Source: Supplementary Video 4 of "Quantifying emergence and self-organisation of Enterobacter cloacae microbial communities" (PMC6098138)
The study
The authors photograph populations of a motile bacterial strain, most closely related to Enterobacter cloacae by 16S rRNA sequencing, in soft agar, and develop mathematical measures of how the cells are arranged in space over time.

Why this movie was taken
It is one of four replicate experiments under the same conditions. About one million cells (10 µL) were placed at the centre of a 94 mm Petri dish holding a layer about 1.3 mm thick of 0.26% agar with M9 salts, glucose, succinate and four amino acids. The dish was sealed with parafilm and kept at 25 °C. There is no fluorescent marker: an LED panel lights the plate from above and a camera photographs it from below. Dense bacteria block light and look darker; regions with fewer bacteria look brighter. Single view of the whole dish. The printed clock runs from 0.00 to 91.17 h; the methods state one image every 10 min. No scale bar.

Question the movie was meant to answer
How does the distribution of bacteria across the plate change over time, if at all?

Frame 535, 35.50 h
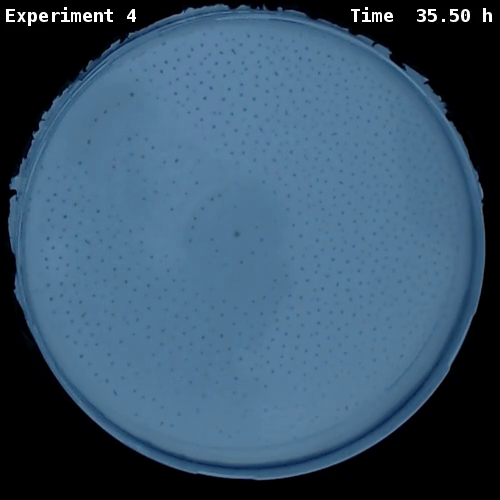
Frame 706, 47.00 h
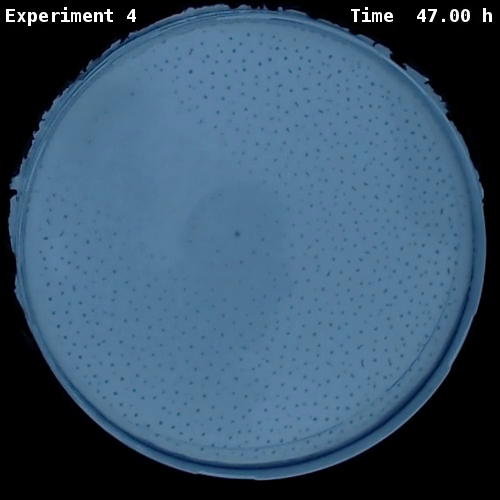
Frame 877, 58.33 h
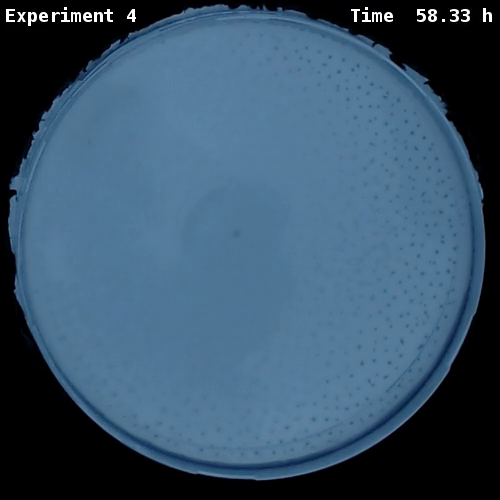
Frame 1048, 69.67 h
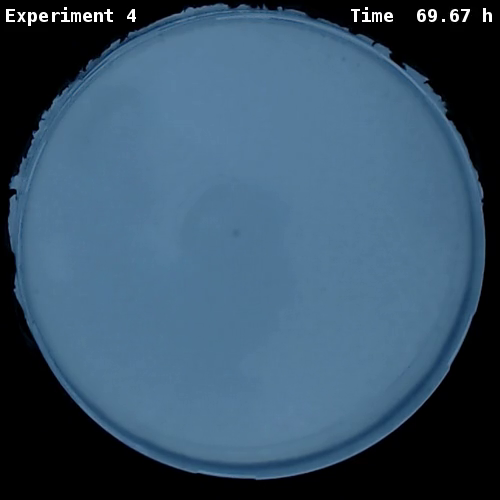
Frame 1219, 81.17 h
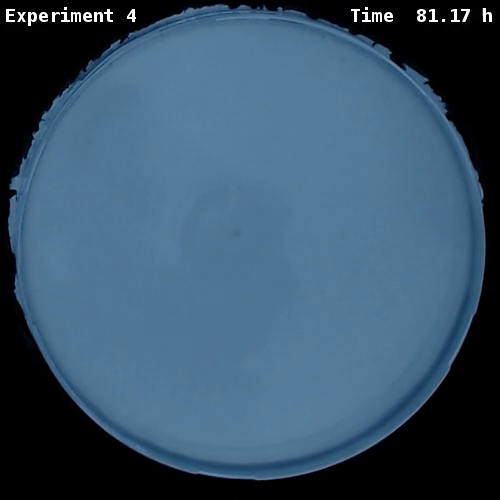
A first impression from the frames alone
Clusters dissolve in a sweep that replays the band's path about 33 h later, whatever their age. Seen: clusters vanish along a curved boundary that crosses the plate in the order the band did. The surviving field at 54.5 h has an inner edge shaped much like the band front at about 21-22 h. By the earlier notes' measurements, loss comes about 31-34 h after band passage, while visible cluster life ranges from about 16 h (strip) to 26 h (far side). Inference: the end of clustering is set by a local clock started at colonisation, probably exhaustion of the substrate that supports attractant release, rather than by cluster age or plate-wide oxygen loss. The surrounding agar darkens as clusters fade, which favours dispersal over lysis. The background does not describe an ordered dissolution wave that keeps the memory of the invasion front.

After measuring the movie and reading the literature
Bacterial clusters dissolve in the order of colonisation
In 4 of 4 dishes, clusters of swimming bacteria broke up in a sweep that followed the colony's earlier spread by about 32-35 hours, and the time the colony arrived predicted the break-up better than the time the clusters appeared.

The cause cannot be tested in these movies: nothing chemical was measured or changed. The order of events can be.

A dense band of swimming bacteria spreads from a strip at the upper left, clusters form behind it, and the clusters later fade. The first reader saw them fade in the order the band had passed. I mapped arrival, onset and loss on about a thousand tiles per plate, and this holds in 4 of 4 plates: arrival explains 85-90% of the variance in loss, with median lags of 32.0-34.8 h. At 54.5 h the surviving clusters overlap the area ahead of the band at 20.4-21.8 h by 0.87-0.92.

The claim 'whatever their age' needs narrowing. Arrival beats onset in 4 of 4 plates, and a fixed lag predicts an unseen plate better than a fixed lifetime in 4 of 4. Experiment 4 formed clusters 5-6 h early yet dissolved only 0.2-2 h early, but that is one plate. At fixed arrival the onset effect is weak to moderately negative, slightly positive in two plates once position and rim are included, and onset helps prediction in two of four. So onset matters less than arrival; it is not shown to be irrelevant.

Other results count against a simple clock. The lag grows by about 1.4-3.8 h across the plate and the loss front is slower than the band (2.3-3.0 vs 3.3-3.5 mm/h), so the sweep is a stretched replay. A slower second front from the same origin would fit. A free curved surface in position fits loss better than arrival alone, and in Experiment 3 distance from the rim predicts equally well.

Dispersal over lysis is weakly supported. Background darkens as spots fade, but the plate drifts darker overall; against still-clustered tiles the background darkens slightly and the tile mean brightens slightly.

Uniformly seeded E. cloacae plates with no band began to dissolve after 36 h (PMC8759663). This suits a local timer without a second front, though conditions differ. Substrate exhaustion remains an inference.

The source paper says aggregates disintegrate, and its Fig. 1a shows a half-cleared quadrant, but what I read gives no order, lag or link to the band. I found none elsewhere; the classic Escherichia and Salmonella papers were unavailable, so priority is uncertain. Seeding one plate at two times, or adding succinate or glucose locally before fading, would decide between clock, front and nutrient.

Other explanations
1. Fixed cluster age. Worse than constant lag in 4 of 4; lifetimes range 16-25 h within Experiment 4. At fixed arrival, later-forming clusters tend to dissolve slightly earlier, not later (per-cluster -0.18 to -0.45, a check, with some onsets capped). A small onset contribution is not excluded. Probability 0.05.

2. One plate-wide trigger, including oxygen loss. Loss is spread over 9-15 h (5-95%) in spatial order, and the plate-wide prediction is worst or near worst. Excluded as sole cause. Local oxygen within a timer is untested. Probability 0.03 alone.

3. Rim control. R2 0.22-0.71; effect after arrival changes sign (-0.49, -0.51, +0.31, +0.46). In Experiment 3 rim distance predicts as well as arrival (2.04 vs 2.06 h). Probability 0.05.

4. A second front from the same origin at 2.3-3.0 mm/h. It fits slopes above 1 and is not excluded by any test here. Probability 0.2.

5. Lab-frame gradient of temperature, tilt or light. All four bands lean upper left. A linear gradient explains 0.12-0.62. A curved position surface fits very well (0.94-0.97), but it can also mimic the arrival map. Probability 0.07.

6. Detection artefact from spot strength. Half-maximum: peak adds 0.01-0.03 to R2 after arrival and rim. Absolute threshold: it adds 0.04-0.16, and arrival alone falls to 0.70-0.86. The order survives both. Probability 0.03 as the main cause.

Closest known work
PMC8759663 (opened) is the nearest. Same: E. cloacae aggregates in 0.26% soft agar that begin to dissolve after 36 h; cores dissolve in simulation when attractant falls below a threshold. Differs: cells mixed uniformly, no band, glucose medium, larger dish; no order of dissolution in the passages read. What is left as new: the order of dissolution and its tie to band arrival.

PMC3789734 (opened): simulated ring leaving spots. Spots stay or coarsen; no ordered dissolution in the passages read.

PMC6098138 (source, opened): disintegration stated, no order or lag.

PMC1299514 and PMC1689676: attempted, not available. These and the Budrene-Berg 1991/1995 and Woodward 1995 experiments are unread; from memory they describe transient spots behind a ring and may already report dissolution in the ring's order.

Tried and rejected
The first cluster-energy statistics failed on empty threshold crossings and were redone. Per-cluster tracking gave loss vs arrival 0.73-0.86 and vs onset 0.11-0.43, but arrival R2 only 0.30-0.62, because a 45 h reference frame capped onsets and some losses fell at that frame; tile values are preferred. The absolute threshold gives false early onsets near the rim. Tiles with no clean band (137-214 per plate, mainly the strip where it began) were dropped, so the strip is untested. My earlier statements that the tile mean darkens in support of dispersal, that onset adds nothing in any plate, and that PMC8759663 is from the same group were too strong or unchecked and are withdrawn.

